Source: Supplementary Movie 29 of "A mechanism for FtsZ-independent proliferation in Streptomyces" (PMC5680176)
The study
The authors compare wild-type Streptomyces venezuelae, a bacterium that grows from its tips as branching hyphae, with a mutant lacking the cell division gene ftsZ. They damage the mycelium mechanically or with lysozyme, an enzyme that attacks the cell wall, and follow individual hyphae by time-lapse microscopy.

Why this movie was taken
It is one of several wild-type examples from the lysozyme pulsing experiments. Cells grow in a CellASIC ONIX microfluidic chamber in TSB medium at about 32 °C; wild-type samples were loaded as spores. The methods give four 20-min pulses, two at 10 then two at 100 µg/ml lysozyme, with lysozyme-free medium in between. Single grey panel, apparently phase contrast, where intact cells look dark; no fluorescent marker. No clock, scale bar or pulse marks are visible in the first and last frames. Images in this study were taken every 5-15 min (probably 5 min here; this movie's own description was not available). The regularly spaced dark objects with bright halos are not identified by the paper.

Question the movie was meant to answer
How do wild-type hyphae respond during and after lysozyme pulses, and does the response differ from place to place?

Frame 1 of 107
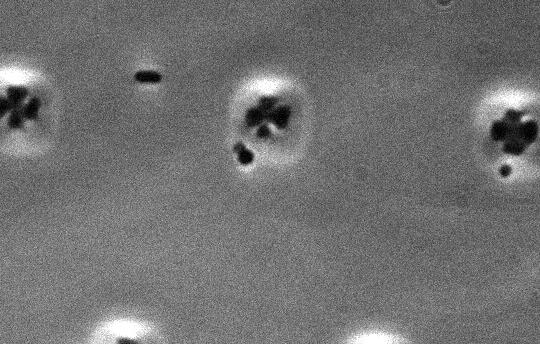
Streptomyces venezuelae is starting here as single cells, probably the loaded spores, none of which carries a germ tube. The best candidates are the isolated dark rod and the rounded dark body with a paler knob that sits against the central support; a smaller, fainter body lies by a neighbouring support. One still frame cannot tell which of them is alive. The regularly spaced, haloed structures are probably chamber supports, because they recur in a lattice with the same form, so I would not read them as colonies.

In other work, a germinating spore first loses its refractility and darkens, then swells and sends out a germ tube [PMC5693915]. If these are spores, their darkness suggests that they may already be past that first step, although it does not prove viability. DivIVA-based complexes at the tips direct new peptidoglycan there, and new tips along the side make branches. FtsZ builds occasional cross-walls that divide the hypha into multigenomic compartments; in S. coelicolor, membranes that form without the FtsZ machinery can also block diffusion between segments [PMC4909990].

Lysozyme cuts the glycan strands of the wall, which normally holds back turgor. The pulses therefore ask whether damaged hyphae lyse, stall or resume growth, and which kind of septum, if any, lets neighbouring compartments survive. With no hyphae present yet, nothing here shows a lysozyme response; this is the pre-growth baseline.

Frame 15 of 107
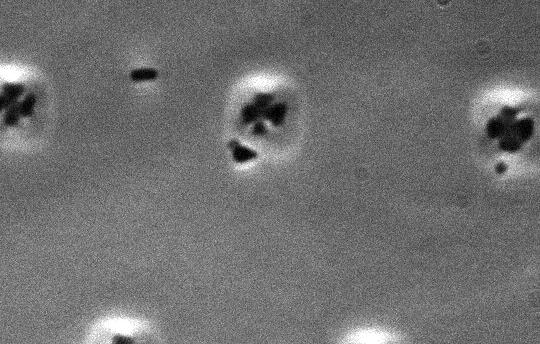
The cell beside the central support is germinating: it has broken symmetry and is pushing out what is probably a germ tube. Its rounded body kept its shape at first, then from about frame 8 one side bulged and sharpened steadily into a short point running along the support's lower edge. Gradual, one-sided growth fits a living spore better than debris, which settles the uncertainty I left earlier. If frames are 5 min apart, this took roughly half an hour, after a similar lag.

Underneath, DivIVA has probably gathered at one site on the membrane and recruited wall synthesis there, so turgor extends the new wall at that spot instead of swelling the whole cell. That polarity site is inferred, since nothing is labelled.

The isolated rod has not lengthened, so it may be dormant, slow or dead. The small body at the neighbouring support is also unchanged. Nothing suggests wall damage or lysis yet.

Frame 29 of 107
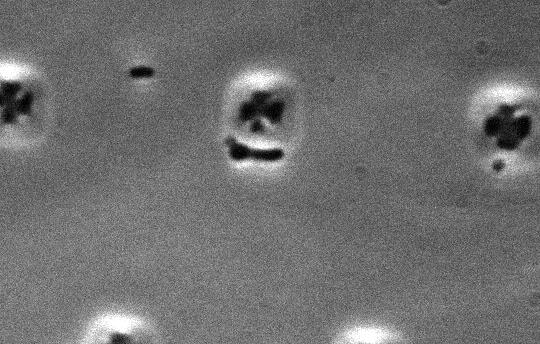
The spore has become a polarised young hypha: its germ tube has grown steadily along the support's edge, roughly doubling the cell's total length. The "probable" germ tube of my last note is now clear, since the tapered point became a blunt-ended tube of nearly even width while the swollen spore body barely changed. That contrast fits wall insertion at the tip, where a DivIVA-based complex probably directs peptidoglycan synthesis, with the wall behind it stiffening enough to resist turgor. Without wall labelling, the growth zone remains inferred.

Extension is continuous and perhaps slightly faster toward the end, as expected if the tip is drawing on a growing supply of precursors. The small knob on the opposite side of the spore has not elongated, so it is not yet a second germ tube.

The isolated rod still has not grown; it looks slightly smaller at the last time point, possibly from focus. The hypha stays dark without stalling or lysing, so I see no lysozyme effect.

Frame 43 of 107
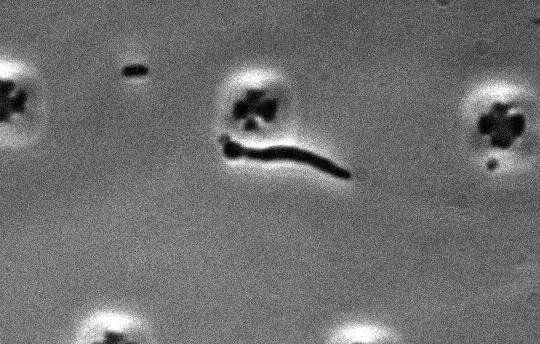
The young hypha is now in sustained tip growth, and it is accelerating: it becomes about two and a half times longer, while its extension per frame roughly doubles from start to end. The rate rises almost in step with length, as expected if the lengthening tube makes more cytoplasm and precursors and feeds them to a single growing tip.

The spore body, the neck beside it and the older tube largely keep their shape, while the leading part turns away from the support from about frame 36. Its path is therefore being written at the tip, which supports polar wall insertion. Reorientation of the tip complex, contact with the support or medium flow could each cause the turn.

No side branch appears, the knob on the spore stays short, and phase contrast would not reveal early cross-walls. The isolated rod has not grown, and its apparent shrinkage earlier was probably focus. The hypha remains dark and continuous, so there is still no visible lysozyme damage.

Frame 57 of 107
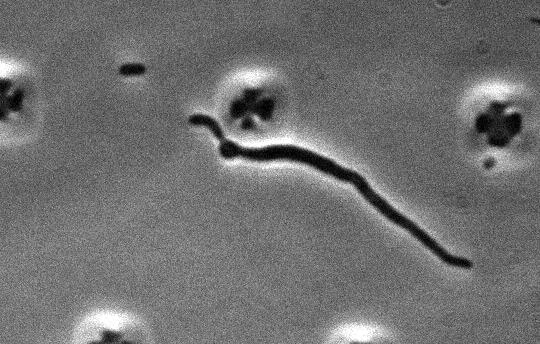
The hypha has become bipolar: the spore's once dormant knob is now a second germ tube. It stays short until about frame 48, protrudes by frame 52, then elongates quickly and bends away from the support. It was probably a late-maturing polarity site, where DivIVA and wall synthesis assembled well after the first tip.

The leading tip no longer accelerates. It advances at a nearly constant rate while the hypha's main arm more than doubles in length, so that tip may have reached its maximum wall-building capacity. Surplus precursors could then support a second tip, raising total growth, although the spore's own timing could also explain it.

Sharp turns near frame 45 and again by frame 57 occur without a visible pause, and the first stays fixed in the older wall. The newer stretch is slightly narrower, so tip geometry may have changed. Whether lysozyme or a medium switch contributed is unknown. Both arms remain dark, with no lysis. The isolated rod is unchanged.

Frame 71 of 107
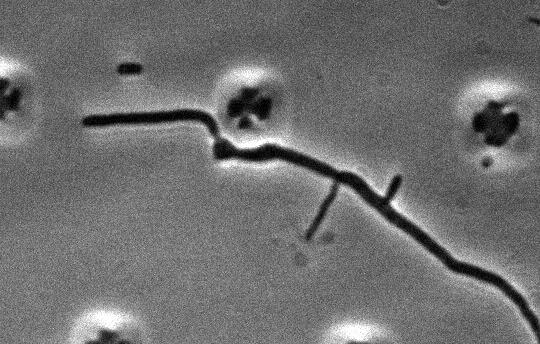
The hypha has begun branching, and one branch with the trunk segment behind it now shows the first probable lysis. The first branch emerges beside the old bend by frame 60, when a new polarity site, probably a DivIVA focus, has restarted wall synthesis along the flank. It extends at a steady pace to frame 68, close to that of the leading tip, then stops within one frame; by frames 69–71 it thins and pales while faint grey material appears around its tip. This suggests the tip wall ruptured and leaked cytoplasm, as newly made wall is plausibly most vulnerable to lysozyme, though pulse timing is unknown.

The trunk behind this branch changes in the same frame interval: its smooth curve snaps straight and it narrows by about a sixth. Branch and trunk therefore probably lost turgor together, as one compartment would. The stretch next to the spore keeps its width, so a kink now marks where the damage ends. The spore body is becoming slightly angular, possibly a new outgrowth forming.

Meanwhile, the second germ tube keeps extending and another branch appears on the trunk's opposite side, farther out, from about frame 67. The leading tip was advancing steadily before leaving view. Damage is local, and some internal barrier probably confines it, though none is visible.

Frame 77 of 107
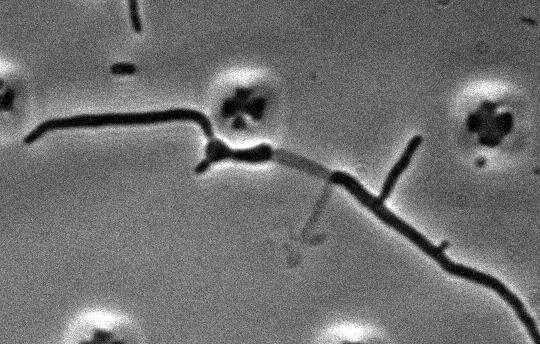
One compartment of the hypha has now lysed completely, while both neighbours live on. Between frames 71 and 72, three frames after the first turgor loss, the failed branch and the trunk segment joined to it abruptly lose phase density together, fade slightly more by 73, then persist as a pale ghost. Cytoplasm has probably drained through a breach, likely at the branch tip, leaving most of the wall standing.

The loss stops sharply at two points on the trunk, where the neighbours stay dark with rounded, apparently turgid ends. A closed septum must therefore have existed, or formed very quickly, at each point. FtsZ-dependent cross-walls are the simple candidate in the wild type, but membranes that block diffusion without the FtsZ machinery are known in S. coelicolor [PMC4909990], and another movie of this study shows ΔftsZ hyphae that also keep sharply bounded dark stretches beside lysed ones. The sharp limits alone do not identify the septum.

The survivors keep polarised growth: the second germ tube lengthens and turns near frame 76, the distal branch more than doubles, and new tips emerge from the spore's corner around frames 73–75 and farther along the trunk by about frame 76. The first hypha of a neighbouring colony enters around frames 76–77. Lysozyme is a plausible trigger, but pulse timing remains unknown.

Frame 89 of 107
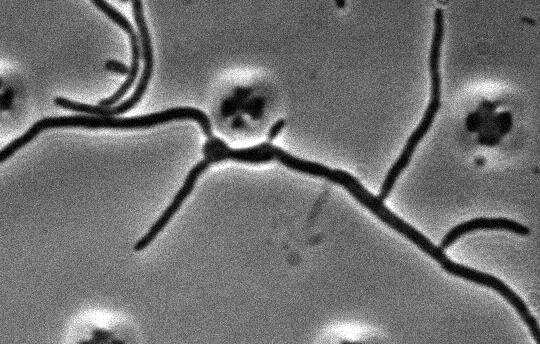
The surviving distal compartment has recolonised the dead segment by growing inside its ghost. From about frames 81–83 its rounded end sends a dark tip backward toward the spore; it is roughly halfway by frame 85 and meets the proximal compartment by 89. The front moves one way, at a pace similar to open branches, which favours tip growth over the ghost simply resealing and refilling. The former cross-wall has probably become a new pole, with DivIVA directing wall synthesis while the old wall acts as a sleeve. Contact does not show that the two cytoplasms have joined.

The proximal survivor responds differently, sending a short branch outward beside the support from about frame 85. The lysed side branch is not refilled and fades.

Other tips elongate without lysis. Neighbouring hyphae enter; one meets the second germ tube near frame 83, turns along it and keeps growing, slightly bowing it. The isolated rod, merely nudged by a passing hypha, still shows no growth.

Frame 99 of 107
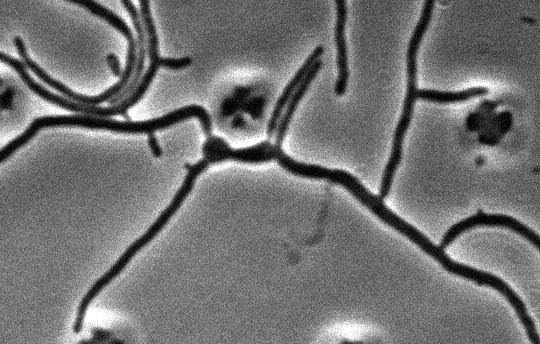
The regrown distal hypha has found its way blocked by the proximal compartment, then escaped sideways and resumed open growth. By frames 90–92 its newly filled stretch bows between the two survivors, as expected if a tip keeps extending against a living, turgid obstacle. By frame 93 a tip emerges beside the proximal cell's outward branch, continuous with the bowed stretch. This makes fusion of the two cytoplasms unlikely and suggests that the old wall sleeve opened or was bypassed at the junction.

Between frames 96 and 97 the bow snaps straight, and the escaped tip jumps ahead about three times as far as its neighbour does in that step. Most of that jump is probably stored slack sliding forward as the load is released, not new wall. The gap to the neighbouring tip halves at once and then closes slowly, and the two run in parallel as separate hyphae.

Elsewhere the mycelium fills in by branching. The long distal branch starts a side branch on the outside of its bend around frames 91–92; this runs into a support, pushes its parent branch away, then slips past by frame 99. The second germ tube also starts a branch by frames 92–93. The spore's arm keeps extending. No further lysis appears, so the survivors have recovered growth, while the dead side branch stays empty.

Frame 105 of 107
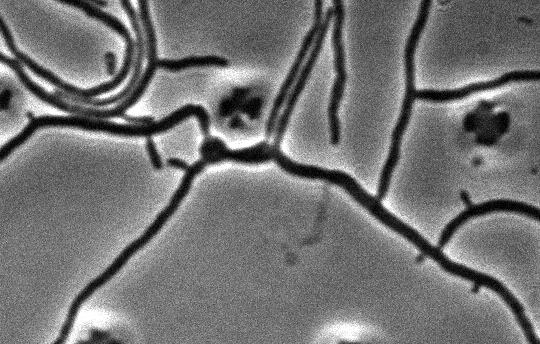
The surviving mycelium has fully resumed growth and is setting up more tips. Two short branches emerge from the distal trunk's lower flank, one as a slight bulge by about frame 99 and both clearly by frames 103–104, and the knob on the arm beside the spore lengthens from about frame 100. Along these flanks, new DivIVA foci have probably restarted wall synthesis. Branches begin slowly: the stub on the arched branch gains little, while the longer side branch farther along passes a support and leaves view.

The arched branch also bows outward and carries its stub back toward the trunk, probably because its out-of-view tip is pushing against resistance, much as the regrown hypha did earlier.

The twin hyphae approach a descending neighbour around frames 100–102. The regrown one touches it by about frame 102, is deflected and slides up along its side; the other turns parallel without clear contact and leaves view by frame 105. The neighbour bends slightly but keeps growing, so contact redirects these tips rather than stopping them.

No further lysis is visible and the dead branch stays empty, so lasting damage here remains confined to one compartment's original contents.

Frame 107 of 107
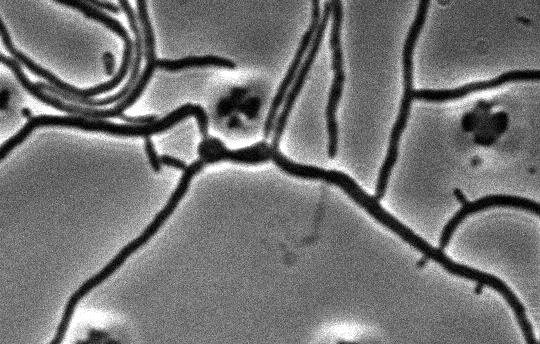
The mycelium ends the movie growing from several tips at different speeds. The descending neighbour adds far more length than the young stubs on the distal trunk and arched branch, which gain only a little. A newly formed branch has probably not yet assembled a full wall-building complex at its tip, or still receives few precursors, whereas an established tip draws on a long cytoplasm behind it.

The knob beside the spore is now clearly a branch: it extends across the gap and reaches the side branch of the second germ tube by frame 107. Contact alone does not show fusion. The arched branch still shifts slightly outward, consistent with continued pushing by its unseen tip.

The dead branch remains an empty ghost. Overall, the wild-type response was local: one compartment lysed, sealed off by septa whose type is not resolved, while its neighbours kept growing and one recolonised its trunk. Lysozyme is the likely cause, but without pulse marks this movie alone cannot prove it.

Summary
*Streptomyces venezuelae* grows by adding wall at hyphal tips, probably under DivIVA control, while turgor extends the tube and septa divide it into compartments. Times assume 5-min frames. One spore began to germinate from about frame 8 (35 min), and its hypha accelerated until about frame 43 (3.5 h), then advanced at a steady rate. A second germ tube emerged by frame 52 (4.3 h) and a first side branch by frame 60 (4.9 h).

That branch grew steadily, then stopped between frames 68 and 69 (5.7 h), just as the trunk segment behind it straightened and narrowed; material appeared at its tip. Between frames 71 and 72 (5.9 h) branch and segment lost phase density together, while the compartments on both sides stayed dark. From frames 81 to 89 (6.7–7.3 h) the distal survivor grew back through the empty trunk. It bowed against the proximal survivor, a tip emerged sideways by frame 93 (7.7 h), and the bow snapped straight between frames 96 and 97. By frame 107 (8.8 h) many tips were growing, but the dead branch remained an empty ghost. The isolated rod never grew.

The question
This movie answers the question partly. The wild-type response clearly differed from place to place. One compartment lost turgor and lysed (frames 69–73), while the second germ tube, spore region and distal trunk kept growing (frames 72–77). The sharp limits of the loss show that septa sealed off the damage. FtsZ-dependent cross-walls are the simple candidate, but FtsZ-independent cross-membranes can also block diffusion in *S. coelicolor* [PMC4909990], and a ΔftsZ movie of this study also shows sharply bounded survivors. Recovery was local too: the distal survivor recolonised the trunk ghost (frames 81–89), the proximal one branched outward (from about frame 85), and the dead branch was never refilled (frames 99, 107).

What remains open is the cause and its timing. Without pulse marks I cannot separate responses during lysozyme from those afterwards, or exclude spontaneous lysis. Two other movies of this study that start from spores also show lysis, but at different frame numbers, so the frame count does not reveal the pulses. The septa are not resolved.

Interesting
First, only the distal survivor visibly grew into the ghost. Its old septum may have become a new pole, whereas the proximal cell placed its tip elsewhere. I am confident of the inward growth but not of the mechanism. Nor is the pattern fixed: in another movie of the study a survivor refills a dead branch from its base. DivIVA-mCherry with a fluorescent D-amino acid would show where poles form, and many lysed segments would show whether direction is biased.

Second, lysis came in two abrupt steps: growth arrest, narrowing and leakage by frame 69, then loss of contents at 71–72, while a younger branch in the next compartment survived. A small breach may first release turgor and later widen, or the membrane may fail after the wall does. I am confident of the sequence, less of the cause. A membrane-impermeant dye and a flow tracer, imaged every few seconds, would locate the breach and time it against lysozyme.

Third, the first tip reached a steady speed around frames 43–57, as the second germ tube started. Tip capacity may saturate and leave precursors for new poles. This is tentative, from one hypha. Varying DivIVA levels or nutrients while tracking many germlings would test it.

